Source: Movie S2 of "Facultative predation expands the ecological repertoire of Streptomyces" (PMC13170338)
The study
The authors grow the filamentous soil bacterium Streptomyces lavendulae YAKB-15 together with the budding yeast Saccharomyces cerevisiae and study how the two organisms interact, using microscopy, gene expression, protein and metabolite analyses.

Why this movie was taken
It is a digitally enlarged close-up of the merged-channel panel of Movie S1, a time-lapse of a live co-culture in synthetic complete medium in a six-well plate at 30°C. The bacterium carries a reporter plasmid in which the promoter of choD (cholesterol oxidase gene) drives GFP, so green reports choD promoter activity. The yeast, strain BY25610, makes the red fluorescent protein mCherry constitutively. Fluorescence is overlaid on a transmitted-light image. A 20x objective was used; images were taken every 10 min for about 24 h. Single panel; no clock or scale bar is readable in the frames supplied. Movie S1 marks two yeast populations; the legend does not say which one is enlarged here.

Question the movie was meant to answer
What happens over time to the shape, number and red signal of the yeast cells, and to the growth and green signal of the bacterium, when the two share a culture?

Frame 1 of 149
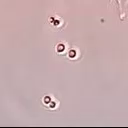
Two microbes with very different ways of growing share this well. *Saccharomyces cerevisiae* multiplies by budding, doubling in roughly 1.5 to 3 hours in synthetic medium when healthy. *Streptomyces lavendulae* grows as hyphae that extend at their tips and branch into a mycelium, feeding by secreting enzymes and also making antibiotics. Cholesterol oxidase oxidises the 3β-hydroxyl of sterols. In this strain ChoD is cell-associated rather than freely secreted, and it is made only with whole yeast cells, live or autoclaved, not with yeast extract (PMC6694107). Yeast are thus its known inducer, and their membrane ergosterol is a plausible substrate. GFP here reports choD promoter activity, not the enzyme itself or its action. The yeast's constitutive mCherry marks cells that still make and retain protein, so its loss could mean lysis or failed synthesis, though bleaching must be considered.

At the start, the yeast population is sparse: about six rounded, refractile cells lie in three pairs, with smooth outlines suggesting intact walls. The touching pairs are probably mothers with buds or recently divided cells, but one frame cannot show whether they are growing. Their mCherry is hard to separate from the tinted background. The bacterium is barely present, probably as the thin filaments entering at one corner, well away from most of the yeast, and no clear choD-driven GFP is visible. The yeast therefore begin without evident hyphal contact.

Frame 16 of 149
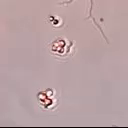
The yeast are healthy enough to proliferate: over about 2.5 hours, the middle and lower pairs each become clusters of roughly four or more cells. Buds emerge at different times, one within about 20 minutes in the middle group and others after about 80, as expected from unsynchronised cell cycles. Daughters stay packed against their mothers. mCherry is now clearer in both clusters, probably because active cells are accumulating it, although overlapping cells also add signal. The uppermost pair neither buds nor brightens, so it may be dormant or dead; it was already like this before any visible hyphal contact.

*S. lavendulae* is growing too. One hypha advances by roughly five yeast diameters in 100 minutes and forms a side branch, consistent with polarised wall synthesis at its tips, and a second filament enters nearby. This confirms the bacterium's presence. choD-driven GFP remains undetectable, so growth near yeast has not yet visibly activated the promoter, and any secreted product has not stopped budding.

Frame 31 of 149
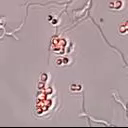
The bacterial mycelium has now reached yeast that are still dividing. Over 2.5 hours the lower cluster roughly doubles, to about ten cells. A loose yeast cell between the clusters enlarges a tiny bud to nearly its mother's size in about 80 minutes, a normal pace. Not all daughters stay packed, as I said earlier: a pair now lies apart from the middle cluster. mCherry persists and is strongest in the piled cells, where overlap probably adds to it.

*S. lavendulae* hyphae enter from several sides. The main hypha keeps its earlier tip speed, while new branches multiply the growing tips. Two branches reach the middle cluster after about 100 minutes, and a filament then continues along its flank. This could be attraction, but other tips grow elsewhere, so exploratory branching explains it equally well. The contacted yeast remain rounded and mCherry-positive, and choD-driven GFP is still not apparent, so brief contact has triggered neither visible lysis nor detectable reporter activity.

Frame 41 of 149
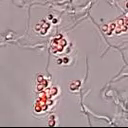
Most of the yeast are still dividing, and their clusters are now shedding cells. At the foot of the lower cluster, a cell grows a small bud and then appears as a separate mother-bud pair just below. The group beside the old dark pair goes from two to four cells within about 30 minutes, too fast for division, so cells probably came loose from the middle cluster. Similarly, the row at the edge largely drifted in.

The loose pair tumbles freely, then stops turning once it touches a hypha, as if pinned or stuck. It keeps its mCherry and seems to start a new bud, so contact alone is not blocking the cell cycle. By contrast, the pair below the middle cluster has not budded and its mCherry fades, an early hint of arrest or death, though a focus change is possible; no hypha visibly touches it.

Hyphae keep extending and branching. One reaches the lower cluster and ends in a bright spot there, perhaps turning out of the focal plane. choD-driven GFP remains undetectable.

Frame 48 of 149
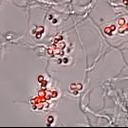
The yeast keep dividing at contact sites while the mycelium closes into a mesh around them. The pair beside the hypha settles the earlier question: its tiny bud grows to around half its mother's width in 70 minutes, so polarised growth continues. The pair also swivels, so I overstated it as pinned.

The clusters are loosening. As a hypha arrives at the middle cluster, its cells spread from a compact pile into a flatter group. A filament emerges from the lower cluster's far side, and about 10 minutes later the lowest cells swing toward it. Advancing tips may be wedging cells apart, but budding and settling could also shift them. Fainter mCherry in the middle cluster therefore probably reflects less overlap, whereas a grey body beside the upper group could be a cell losing its contents. The dark pairs still do not bud.

One branch advances roughly three yeast diameters and meets another hypha. No convincing choD-driven GFP appears; the faint fringe by the lower cluster follows no hypha and is probably artefact.

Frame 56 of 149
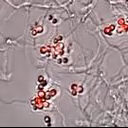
The yeast are no longer behaving as one population: some still grow while others lose mCherry. Beside the hypha, the half-sized bud reaches nearly its mother's size over 80 minutes, so at least this cell's growth machinery still works. In contrast, the cells on the upper arm of the lower cluster darken mainly within about 20 minutes and stay dark, losing roughly two thirds of their mCherry. The cluster's core is still the brightest part but has begun to dim too, by about 40%, while the middle cluster keeps or gains signal. Such patchy loss argues against bleaching. Leakage through damaged membranes inside intact walls would fit. The drifting pair below also looks dimmer without visible hyphal contact, so any harmful factor could be diffusible, though this is a guess.

*S. lavendulae* keeps tightening its mesh. A thick branch advances about three yeast diameters toward the middle cluster, whose cells spread and rearrange further, and filaments lengthen on both sides of the lower cluster. No choD-driven GFP can be made out in this overlay, but the separate GFP channel (Movie S1) shows a first tiny focus in the densest mycelium from about 8 hours. Promoter activity is therefore starting, far from these yeast, while mCherry is being lost.

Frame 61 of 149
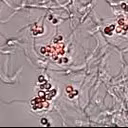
The yeast are now losing mCherry cell by cell, and the loss has deepened in the core of the lower cluster. The core dims over about 50 minutes to roughly half its earlier level, while cells on the cluster's side arm go from dull to nearly unlabelled within the last 10. In the pair at the far edge, one cell empties while its partner stays deeply labelled, and the middle cluster keeps its signal. mCherry is a stable protein, so halted synthesis alone should dim cells slowly. Sudden loss inside persistent outlines fits leakage through a permeabilised membrane, with the wall left standing. The dark upper arm now shows sharp, hollow-looking rings, so defocus does not explain its darkness.

I see no clear new bud. The freely turning triplet keeps mCherry mainly in its largest cell.

*S. lavendulae* continues to extend and thicken its mesh. choD-driven GFP is still lost in the overlay, but in the separate GFP channel (Movie S1) the focus in the dense mycelium brightens and a second appears on the sparse side, both away from the dimming yeast. A secreted membrane-active antifungal is possible, but the movie cannot identify it.

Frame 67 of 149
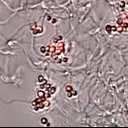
The yeast have largely stopped growing while *S. lavendulae* keeps filling the space between them. Over this hour I see no clear new bud, and the small cells of the triplet barely enlarge, unlike the earlier bud that grew visibly in 70 to 80 minutes. Arrest is therefore the likelier reading. At the far edge, the partner that had kept its mCherry dims late in the interval as the pair swings round, so leakage or a changed orientation could explain it. Loss is not universal: the lower core, middle cluster and largest triplet cell stay labelled. The emptied cells keep their outlines, so their walls have not visibly been digested.

A thin hypha extends from the bright junction down to the triplet, and the mesh thickens beside it. Its target cell keeps most of its mCherry, so contact brings no immediate loss.

A pale patch appears at the middle cluster's lower edge in the last 10 to 20 minutes. It coincides with a new patch in the separate GFP channel (Movie S1), so it is probably early choD-driven GFP, from hyphae lying against yeast that still hold mCherry.

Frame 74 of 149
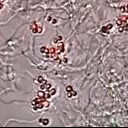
The bacterium's choD-driven GFP now becomes persistent while the yeast continue to lose mCherry. Signal grows in the densest mycelium beyond the triplet, at a hyphal knot from about 30 minutes in and at the lower edge by the end. The pale patch at the middle cluster also persists, faintly in the overlay but clearly in the separate GFP channel (Movie S1), so one focus lies against yeast. Most other hyphae touching yeast show no GFP, so contact alone is not a sufficient trigger. Mycelial age, crowding or sterol released by dying yeast could each contribute. Stacked hyphae also make weak GFP easier to see, and GFP must mature, so activation may have begun earlier.

The triplet's largest cell loses nearly all its mCherry within about 30 minutes but keeps its outline, again fitting leakage through a damaged membrane. A hypha had reached it shortly before, though other cells dimmed without visible contact. The middle cluster fades patchily, whereas the small upper group stays labelled. A dense yeast cluster whose edge now shows at the upper corner is also strongly labelled, which argues against bleaching. A dark group abruptly separates from the far cluster, and no new bud is clear.

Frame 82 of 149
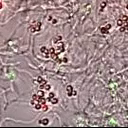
*S. lavendulae* now switches on choD-driven GFP at several separate sites. The two foci beyond the triplet brighten steadily, a hyphal knot on the opposite side becomes clearly GFP-positive about 20 minutes in, and another weak patch appears in the upper mycelium by the end. The opposite knot lies in sparse mycelium away from yeast, so neither a dense mat nor yeast contact seems necessary. A diffusible cue or local hyphal age could explain this patchiness, though knots also concentrate weak signal. The patch beside the middle cluster strengthens and hyphae just below turn faintly GFP-positive.

Meanwhile the middle cluster loses most of its mCherry, and the long-labelled upper group dims sharply within about 20 minutes. A few lower-cluster cells stay labelled, as does the dense cluster at the upper corner. As cells empty, a weak diffuse signal rises in the mCherry channel across the field, as released mCherry might do, though medium or mycelial fluorescence could also cause it. No new buds appear, so when a small group abruptly swings off the lower cluster, that is loosening rather than growth. The triplet's changed profile could be tilting or early collapse; its walls remain.

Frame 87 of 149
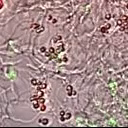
*S. lavendulae* is raising choD-driven GFP in its existing foci while the yeast clusters fall apart without growing. The knot at the mycelium's sparse side and the focus beyond the triplet both strengthen, and weak signal now surrounds the bright hyphal junction near the upper group. At the middle cluster, the yellow-green signal spreads across several lower yeast cells late in the interval. Active hyphae threaded over or under these cells would explain it, and sterol from dying yeast could be a local inducer. However, dead yeast can autofluoresce broadly, so I cannot assign all of this signal to the promoter.

The group that had swung off the lower cluster breaks free within 10 minutes and drifts away as three dark, intact outlines, so the mesh does not hold it. The upper group also opens out. No new bud appears, and only a few lower-cluster cells retain strong mCherry. The triplet by the hypha keeps its shape, favouring tilting over the early collapse I suggested.

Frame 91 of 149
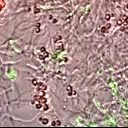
The yeast clusters keep coming apart without growing, and this helps locate the choD-driven GFP. In the last 10 minutes, four dark cells pull away from the middle cluster. The GFP signal stays behind and looks brighter, while the departing cells show none. That favours reporter-positive hyphae over yeast autofluorescence, although one or two yeast still overlap the signal.

The long filaments below that cluster change in the same step, from smooth and continuous to broken and granular. Hyphal lysis or snapping under tension could explain this and free the yeast, but local movement out of focus is also possible; nearby hyphae stay sharp.

The mycelium beyond the triplet also extends its GFP along more filaments, and the patch beside the middle cluster gains about half again. The knot on the sparse side rises more slowly, by about a quarter, so promoter activity is still patchy.

The lower cluster's brightest cell loses about 40% of its mCherry over 40 minutes, part of it in the last step, with its outline intact. The upper group splits within 10 minutes, and I see no new buds.

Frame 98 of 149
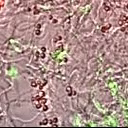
*S. lavendulae* keeps choD active while the yeast, now non-growing, are only being moved about. GFP rises by more than half beside the middle cluster and by about a quarter in the dense mycelium beyond the triplet, but the knot on the sparse side barely changes. Reporter GFP is usually stable, so a steady knot could reflect old protein as much as continuing transcription, whereas the rising foci imply continuing synthesis.

The granular filaments below the middle cluster stay broken-looking for the full 70 minutes, which makes a brief focus shift less likely and favours hyphal fragmentation or lysis. Elsewhere hyphae still grow: a new filament appears beneath the knot in the last 20 minutes.

The top cells of the lower cluster splay outward, fold back and splay again, with no gain in cell number. This reversible movement suggests a loose hinge between cells, not division or progressive dispersal. The four detached cells rearrange but do not drift off, so something probably holds them. A few lower-cluster cells retain mCherry, and the triplet keeps its outline, showing that walls outlast the loss of contents.

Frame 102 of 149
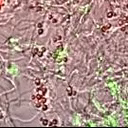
The yeast remain arrested, and the movement here is mechanical. The four cells detached from the middle cluster swing toward the GFP-positive patch and back within about 20 minutes, still as one group. That return strengthens the idea that a flexible tether, perhaps a hypha or unseparated cell walls, holds them. The splayed top of the lower cluster folds inward within 10 minutes and stays folded. mCherry-channel signal in that cluster climbs gradually over the 40 minutes rather than jumping with the fold, so overlap can be only part of the reason; autofluorescence is possible.

The broken-looking filaments between the clusters also shift and regroup, as expected of a slack or fragmented mesh, although flow could move intact hyphae too. At the upper far side, a dark cell turns and exposes a small partner; the pair was hinted at earlier, so this is probably rotation rather than a new bud.

choD-driven GFP still rises slightly in the dense mycelium and, more clearly, along hyphae just below the middle cluster, forming a tail from its patch; the sparse-side knot is level. Emptied yeast, including the triplet, keep their outlines, so no wall digestion is visible.

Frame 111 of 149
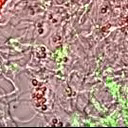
*S. lavendulae* keeps choD active in its established mycelium while one reporter focus collapses far too fast for gene regulation. GFP brightens by nearly a third in the dense mat beyond the triplet, and the tail of hyphae below the middle cluster strengthens too, supporting a bacterial source.

In contrast, the sparse-side knot holds for about 50 minutes, then within 10 minutes shrinks from a broad glow to a small patch and loses its dark body. Switching off the promoter would leave stable GFP behind, so detachment, a change in height or local lysis is likelier. The four tethered yeast swing round in the same step, which favours a mechanical disturbance.

Some non-growing yeast now gain signal. In the lower cluster's core, the mCherry-channel signal rises by about half without any bud and before GFP-channel signal appears there. Renewed mCherry synthesis seems unlikely in emptied, arrested cells, so stacking, refocusing or autofluorescence are likelier. The triplet gains a weak GFP-channel signal, perhaps from a GFP-positive hypha over it or autofluorescence of dead cells; yeast do not carry the reporter. Outlines persist, and I see no convincing new bud.

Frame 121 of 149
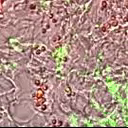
The dead or arrested yeast are still being moved about, and some now give a signal that probably does not come from the choD promoter. In the lower cluster's core, one spot that had only mCherry-channel signal gains GFP-channel signal over roughly 50 minutes and holds it. Its mCherry-channel signal rises by about a third at the same time, so the cell is brightening in both. The triplet keeps its weak mixed signal too, following the cell's outline rather than a filament. This shifts me toward broad autofluorescence of dying yeast, although a GFP-positive hypha lying across the cells, or stacking of cells, remains possible.

The four tethered cells swing toward the GFP-positive filament, back, then up against it again, where they stay for the last 30 minutes. Several mCherry-labelled cells join the pair near the bright junction within 20 minutes, too fast for division, so they drifted or turned into view.

*S. lavendulae* keeps choD-driven GFP at the established sites, still rising slightly in the dense mat, with weak new spots on filaments beside it. Yeast walls remain intact.

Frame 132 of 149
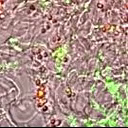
The yeast remain non-growing, and GFP-channel signal mixed with mCherry-channel signal is spreading among the dying cells. In the lower cluster it roughly doubles and extends from the core into cells below, staying with the cell bodies as the group shifts, while the mCherry-channel signal does not fall. That fits autofluorescence of damaged cytoplasm, though overlying hyphae are not excluded. In the group near the bright junction it appears within about 20 minutes as the cells realign, so newly exposed cells or overlap with a GFP-positive hypha are as likely there. Not every dead yeast gains it: the four tethered cells swing off the GFP-positive filament and stay dark for the last 50 minutes or so, so their earlier tint was probably the filament's.

That swing coincides with folding at the top of the lower cluster and separation of crossed hyphae at the sparse side, suggesting shared mechanical release or flow.

*S. lavendulae* keeps choD-driven GFP in the mat with little further change. Most yeast outlines, including the triplet, persist.

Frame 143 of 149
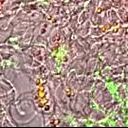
The mixed GFP- and mCherry-channel signal now spreads through separate groups of non-growing cells, so a change inside dead yeast is the likeliest cause. In the lower cluster GFP-channel signal builds gradually for nearly two hours, from core to both ends, to more than double its earlier level. The mCherry-channel signal also rises somewhat, so the shift is a gain in both channels rather than mCherry fading to expose GFP. From about 40 minutes in, the change also appears in the dark pair above the middle cluster, which never budded or showed clear mCherry, and later in a lone cell near the upper edge. The signal fills cell bodies and rises without large movements, which argues against overlying hyphae. Broad autofluorescence of degraded cytoplasm fits, although GFP released by lysed hyphae could also enter leaky yeast.

The change remains selective: the four tethered cells do not gain it. Their outlines become indistinct by the end, through collapse or a change in focus, whereas most other walls persist and no buds appear.

*S. lavendulae* keeps its choD-driven GFP sites, but the mat weakens by about 15%, suggesting that reporter accumulation has stopped.

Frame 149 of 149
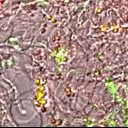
The yeast and bacterial signals now move in opposite directions, which helps separate them. The dark pair above the middle cluster keeps gaining GFP-channel signal, and the lower cluster's yeast hold their strong signal in both channels, while *S. lavendulae* loses GFP. A change inside dead yeast, such as autofluorescence, therefore fits better than overlying hyphae, though uptake of GFP from lysed bacteria is not excluded. The triplet instead loses GFP-channel signal and keeps its mCherry-channel signal, so the change is not uniform.

The bacterial loss is progressive. In the separate GFP channel (Movie S1), the dense mat dims by about a fifth over the hour, and the weaker mycelium near the lowest yeast and the tail below the middle cluster by nearly half. Its apparent 10-minute disappearance from weak filaments in the overlay is sharper than in that channel, so it is not a sudden lysis. Falling promoter activity with GFP turnover, bleaching or gradual lysis could each contribute. The brightest foci persist.

The movie ends with non-growing yeast, largely intact in outline, inside an established mycelium. The first mCherry losses came before GFP was resolved in this view, but most of the loss overlapped with its onset, so the order of events alone neither credits nor clears choD activity.

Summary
Budding yeast and a filamentous bacterium share the medium, and the bacterium ends up filling the space while the yeast stop growing. During the first 8 to 9 hours, about six yeast bud into clusters, strongly labelled by constitutive mCherry. *S. lavendulae* hyphae extend, branch and reach dividing yeast by about 5 hours without immediate harm. One pair dims by about 7 hours; the lower cluster loses most of its mCherry between about 8 and 10 hours, the triplet at about 11 and the middle and upper groups by about 13.5. No clear new buds follow arrest. Outlines mostly persist, so contents probably leak or degrade inside standing walls.

In the overlay, choD-driven GFP is first seen beside the middle cluster at about 11 hours and is established in scattered hyphal foci by 12. The separate GFP channel of the same recording (Movie S1) shows tiny foci in the densest mycelium from about 8 hours. GFP strengthens until about 21 hours, then declines gradually. Clusters loosen, probably through hyphal movement or flow. From about 18 hours, many non-growing yeast brighten in both channels, probably by autofluorescence. A secreted antifungal could explain the arrest, but nutrient depletion is also possible.

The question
The movie answers this partly. Yeast multiply, then stop increasing by about 10 hours; later changes in number are mostly drift or obscured cells. Most stay rounded, with some outlines indistinct at the end. mCherry is still strong in many cells at frame 56 and largely lost by frame 82; mCherry-channel signal is partly higher again in the lower cluster by frame 112, and is joined by GFP-channel signal there by frame 149. The mycelium expands for most of the movie. choD-driven GFP is invisible in the overlay at frame 56, focal at frame 82, strong at frame 111 and weaker at frame 149. This close-up lies between the two populations marked in Movie S1. There, a dense neighbouring cluster, described as unaffected, keeps its mCherry, so bleaching cannot explain the losses. The first dimming precedes visible GFP here, but most of the loss overlaps with GFP onset in the wider field. Order therefore does not settle cause, and there is no yeast-alone or bacterium-alone control.

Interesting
1. Non-growing yeast gain signal in both channels late, including the uppermost pair, which never budded or showed clear mCherry. The mCherry-channel signal rises as GFP-channel signal appears, so this is not mCherry fading. Broad autofluorescence of degraded cytoplasm fits best; uptake of GFP or of a fluorescent bacterial metabolite is possible. Moderate confidence. Spectral imaging, unlabelled yeast and a bacterium lacking GFP would separate these.

2. mCherry-channel signal in the lower cluster's core more than doubles between about frames 97 and 112, without growth and before GFP-channel signal rises there. Autofluorescence, overlap or refocusing could explain it; recovery of mCherry seems least likely. Low to moderate confidence. Confocal stacks, a membrane-impermeant dye and unlabelled yeast would test this.

3. choD reporter activity is patchy: some foci lie away from yeast, another sits beside the middle cluster while its cells still hold mCherry. This strain makes ChoD only with whole yeast, live or autoclaved (PMC6694107), so a yeast-derived cue is likely, but local hyphal age could set where it shows. Moderate confidence in the patchiness, low in its cause. Bacterium-alone cultures, added ergosterol and a second constitutive bacterial reporter, correcting for stacked hyphae, would help.

